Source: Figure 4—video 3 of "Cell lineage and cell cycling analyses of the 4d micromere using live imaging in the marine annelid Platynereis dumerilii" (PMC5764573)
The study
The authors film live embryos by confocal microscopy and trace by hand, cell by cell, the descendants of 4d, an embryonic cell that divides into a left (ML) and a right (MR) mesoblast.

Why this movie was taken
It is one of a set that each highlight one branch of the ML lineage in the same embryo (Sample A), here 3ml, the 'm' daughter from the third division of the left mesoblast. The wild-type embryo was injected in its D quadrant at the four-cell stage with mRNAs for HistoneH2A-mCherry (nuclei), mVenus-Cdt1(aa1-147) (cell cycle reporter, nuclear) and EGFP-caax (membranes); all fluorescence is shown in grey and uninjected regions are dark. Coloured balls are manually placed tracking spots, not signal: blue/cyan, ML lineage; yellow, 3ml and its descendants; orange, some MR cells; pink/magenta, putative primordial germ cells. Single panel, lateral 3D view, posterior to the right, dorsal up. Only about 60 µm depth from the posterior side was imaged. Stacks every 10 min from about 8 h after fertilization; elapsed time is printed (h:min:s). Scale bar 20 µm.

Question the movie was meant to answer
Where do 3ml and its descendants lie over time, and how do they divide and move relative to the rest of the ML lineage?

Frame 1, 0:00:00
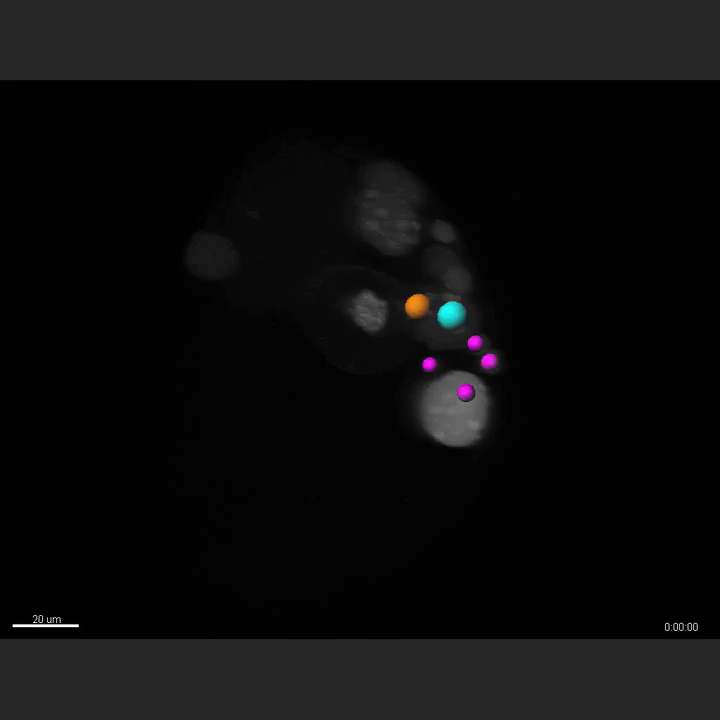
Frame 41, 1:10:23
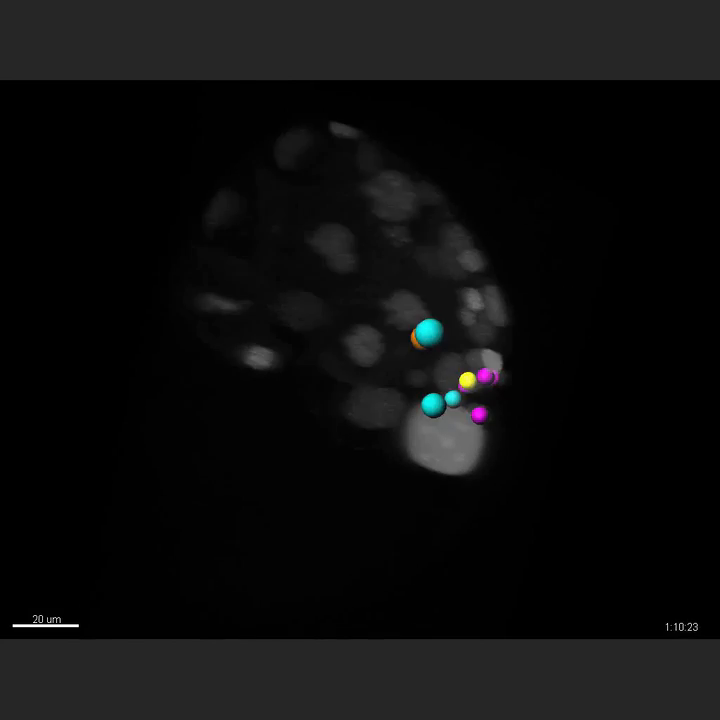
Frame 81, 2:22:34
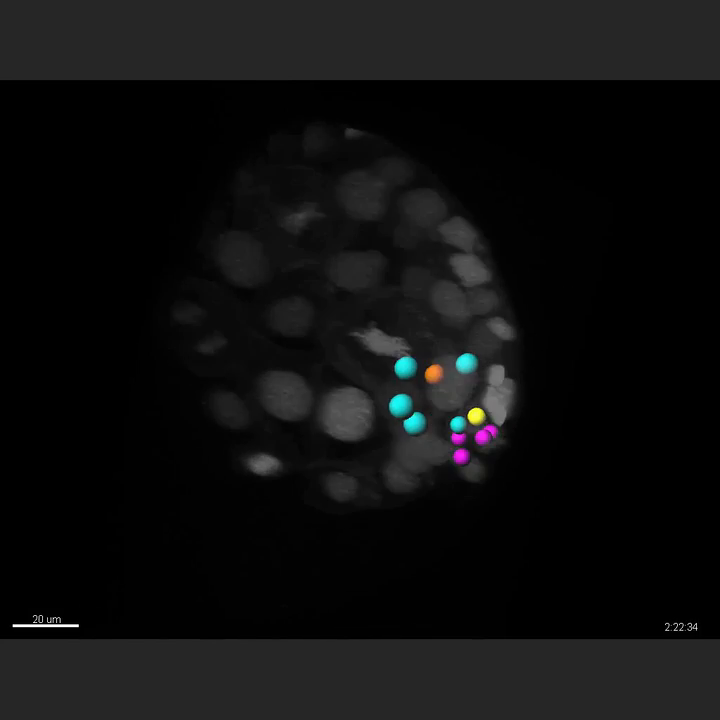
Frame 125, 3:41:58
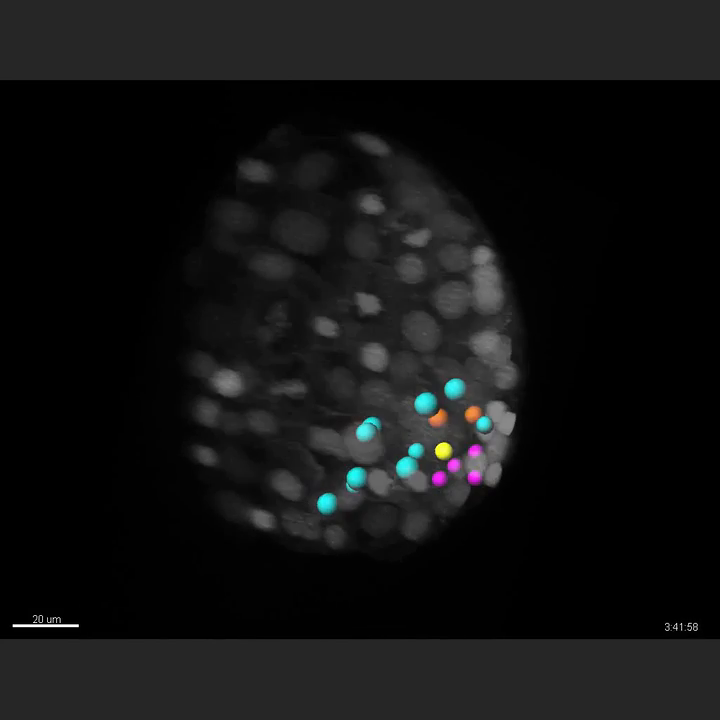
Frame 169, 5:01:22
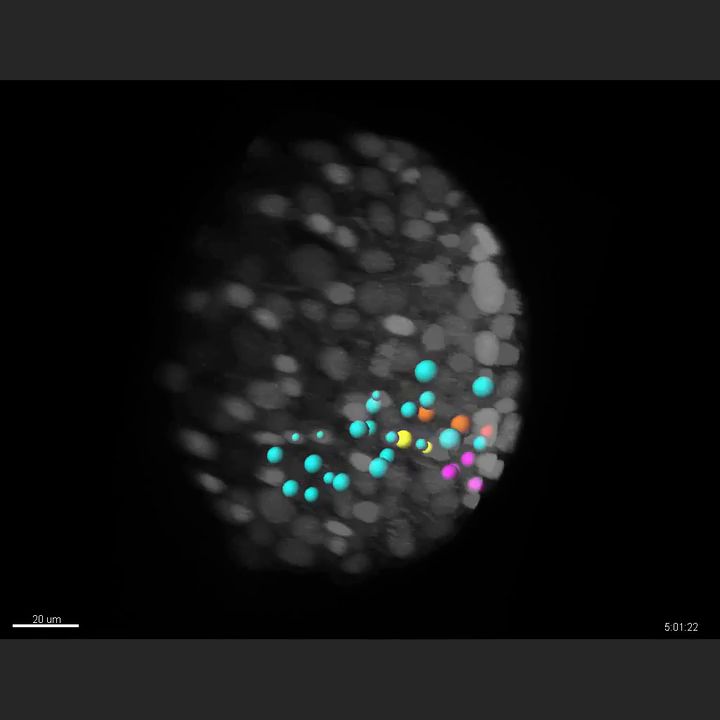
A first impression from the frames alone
3ml and 4ml, born about half an hour apart, end a roughly four-hour pause within the same ten-minute time point. Frames: 3ml is present by 0:12:38, still single at 4:14:27 and two cells by 4:28:53 (4:21:40 in the notes). 5ml and 6ml, born later with larger markers, divide within about 2.5 to 3 h of the start. According to the notes, 4ml divides at the same time point as 3ml. Inference: a countdown from birth would offset the two by about 30 min. A shared local cue, a common developmental clock, or birth volumes that offset the age difference fit better. Both cells touch the germ cell cluster, so a niche-like hold is conceivable. With n=1 on one side, coincidence remains possible.

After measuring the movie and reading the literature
Two small mesoderm cells divide at once
In one hand-traced worm embryo, two small mesoderm cells born 30 minutes apart both divide at the same 10-minute time point about four hours later; this is one event, and whether a shared signal or chance aligns them has not been tested.

The left mesoblast of Platynereis buds off two putative germ cells that stop dividing, then 3ml and 4ml, then the founders of the larval segments. The first reader saw that 3ml and 4ml, born about half an hour apart, divide at the same time point, and proposed a shared cue, a common clock, offsetting volumes or a hold by the germ cells, leaving coincidence open.

The tests that would choose among these could not be run. The two cells are traced on one side of one embryo; the right side and the other samples are not traced for them. This is one event.

That event is in the tracking data. 3ml appears at 10 min and 4ml at 40 min, and each becomes two spots at 4 h 20 min in lateral and posterior renderings of the same tracking. First cycles are about 250 and 220 min. Other nuclei hide the cells in the raw projection, so I saw neither mitosis independently.

The argument that a countdown from birth would keep the 30-min offset assumes equal countdowns. They are not equal here. The three cells described as small, 3ml, 4ml and 8ML, take about 200-250 min; four larger ones, 5ml to 8ml, take about 50-110 min, and 6ml, born after 5ml, divides before it. Slower cycling of small cells is known in C. elegans. I infer, without volumes, that size contributes. It cannot be the whole account, since 3ml and 4ml look alike in size yet differ by 30 min.

Chance is plausible but not shown. Of the 13 other tracked left cells, 2 divide in that stack and 2 more in the next, so a random partner would coincide about 15% of the time. Against chance, one daughter of each cell also divides within 1-2 stacks of the other in the published tree, though the second 4ml daughter is 7-8 stacks later. A clock tied to embryo age or a local cue therefore stays open.

A germ-cell hold fits less well. 4ml is about 15 um from the nearest germ cell some 70 min before it divides and about 23 um away just before, while 3ml stays within about 13 um (projected distances). Leaving does not time both, though contact was not measured.

The paper draws the coincident split in its trees. The passages I read do not remark on it, and the Discussion calls 3ml to 8ml fast cycling, which passes over these long first cycles. The figures and supplements I opened add no data on 3ml or 4ml beyond the births and the tree.

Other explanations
1. Clock tied to embryo age. For: zero offset despite births 30 min apart; one daughter of each is also nearly in step. Against: the second 4ml daughter is 7-8 stacks later; ML divisions as a whole spread over many stacks. Untested. About 22%.
2. Local cue shared by the pair. For: neighbours in projection, moving together. Against: nothing direct. Untested. About 13%.
3. Germ-cell hold, released on leaving. For: 4ml leaves first; 8ML, in contact with germ cells, is slow. Against: 3ml divides still within about 13 um and 4ml about 70 min after reaching 15 um, so leaving does not time both; the teloblast kept dividing every 30-50 min nearby. Contact itself was not measured. About 5%.
4. Tracking error of a stack or more. The mitoses were not seen independently. A one-stack error leaves the pair nearly synchronous. About 5%.

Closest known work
PMC5764573 (source, opened): nearest. Same cells, same tree; it draws the coincident split. What is left as new is the remark that the splits coincide despite births 30 min apart, and that these two first cycles are long.
PMC4309120 (passages opened): in C. elegans, smaller cells cycle more slowly by a power law, with lineage-dependent strength. Differs: species, volumes measured.
PMC3348064 (passages opened): Platynereis germ-cell precursors take up EdU only shortly before gastrulation (6-8 hpf). In the passages read it does not time 3ml/4ml.
PMC3724503 (passages opened): Crepidula 4d lineage; left and right counterparts generally form synchronously. No same-side coincidence in the passages read.
PMC11151110 (abstract only): in human 2-cell embryos the larger cell divides first.
Fischer and Arendt 2013 did not come up in my search and was not read.

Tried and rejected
- Seeing the two mitoses in the raw Sample A projection: overlying nuclei, inconclusive.
- Sample B as a second embryo: no spots, cells not identifiable.
- Right side: 3mr/4mr not traced.
- Agreement between lateral and posterior movies as replication: rejected, same tracking.
- My earlier chance estimate of 3/14: replaced by 2/13, because it counted 4ml as its own background.
- My earlier wording that the daughters are not in step: narrowed, because one daughter of each nearly is.
- Clock strip crop missed the clock.
- Automatic spot counts are uncertain by about 1-2 where spots overlap; views differ at idx 18-22 and after idx 26.

